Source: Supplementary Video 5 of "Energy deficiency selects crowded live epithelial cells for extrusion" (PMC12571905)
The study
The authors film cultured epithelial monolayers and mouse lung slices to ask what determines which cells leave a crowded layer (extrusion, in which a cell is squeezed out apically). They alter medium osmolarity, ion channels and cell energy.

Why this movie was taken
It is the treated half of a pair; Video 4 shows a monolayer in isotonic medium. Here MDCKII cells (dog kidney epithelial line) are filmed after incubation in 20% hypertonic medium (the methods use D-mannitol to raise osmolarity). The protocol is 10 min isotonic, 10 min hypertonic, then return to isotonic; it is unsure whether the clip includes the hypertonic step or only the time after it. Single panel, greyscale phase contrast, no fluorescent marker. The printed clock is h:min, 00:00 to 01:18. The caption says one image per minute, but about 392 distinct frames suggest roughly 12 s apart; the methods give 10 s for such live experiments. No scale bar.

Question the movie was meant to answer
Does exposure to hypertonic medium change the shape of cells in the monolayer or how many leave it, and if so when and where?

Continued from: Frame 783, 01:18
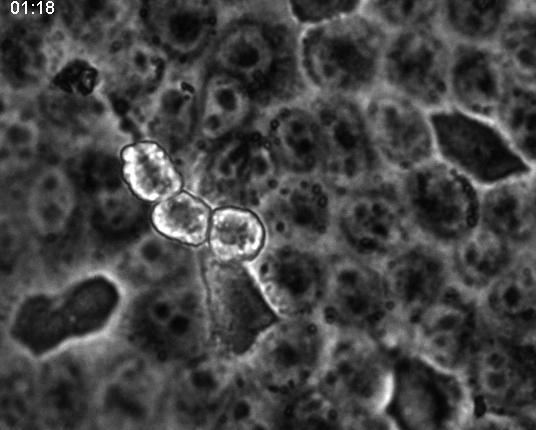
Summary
MDCKII cells form a sealed sheet in which water follows ions and contractile actomyosin pulls against junctions. Up to about 00:10, several dense cells lightened and seams softened across the layer, probably volume recovery, though focus may contribute. At 00:13 one central cell abruptly turned dark and angular, probably through rapid ion and water loss, while its neighbours looked ordinary. It smoothed, paled from 00:24, heaped into a bright, thick body at 00:33–00:35 and lost its visible tapered anchors by 00:40. Further collapses followed: two cells in line with it (00:45, 00:48), one below (00:58), one farther off that darkened only at its edge (01:03), two round cells (01:08), one far right (01:14) and one at the top edge (01:18). The two round cells had first paled, spread and met over about 50 minutes. The second and third cells were heaped by 01:11. Early extrusion is the best reading: the paper's untreated Video 2 shows the same beaded rim, dark phase and bright round body, while the caspase-3-positive cell in Video 3 shrinks without the rim. Death is not excluded here. As the first two bodies drew in, losing at least a fifth of their footprint, no gap opened, so neighbours probably occupied the space. No cell visibly floated away.

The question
The movie answers partly. Cell shape clearly changes. A mild relaxation is shared by much of the layer in the first ten minutes; the strong changes are in individual cells: collapse at 00:13, a compact bright body by 00:41, a cluster at 00:58, and three heaped cells plus several dark ones by 01:18. Eight collapses are visible, counting the two round cells as one; seven occur from 00:45 onward. They start centrally, then appear at scattered sites. Three cells are far along the extrusion path, but the number leaving cannot be given, because none detaches and phase contrast does not show whether the layer is closed beneath them. In the isotonic Video 4, over the same 78 minutes, the sampled frames show no comparable sudden dark, angular collapse; one site near its edge slowly opens bright seams, with cells breaking down or rounding from about 00:23, and another seam opens near 01:11. The contrast fits an effect of hypertonic medium, but it is one field of each, with different starting cells and an uncertain time for the hypertonic step.

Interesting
First, collapse takes about a minute, but heaping begins 17–24 minutes later in all three cells that completed it, fast in two and gradual in one. This could mean a quick ion-channel switch followed by slow contraction or adhesion loss. The sequence is clear; the mechanism is a guess. Imaging volume, myosin and E-cadherin together, with channel or ROCK inhibitors, would test it.

Second, four collapsed cells adjoin in a chain, and the two round cells collapsed together, yet others were isolated. Neighbours may transmit tension or ions, or share a prior weakness; in the untreated Video 6 a second cell touching the extruding one also gains the depolarization dye. Confidence is low with so few events. Spatial statistics over many fields, gap-junction blockers and laser ablation could separate these.

Third, heaped bodies stayed in place for long periods (the first from 00:35 to 01:18), with reversible bulges and clefts and, in the second, a thin strand. Final release may be a separate, limiting step, or these may be dying cells. Crowding-induced extrusion elsewhere mostly expels living cells (PMC7619646). Confidence is moderate. Caspase and membrane-integrity dyes with z-stacks would distinguish them.

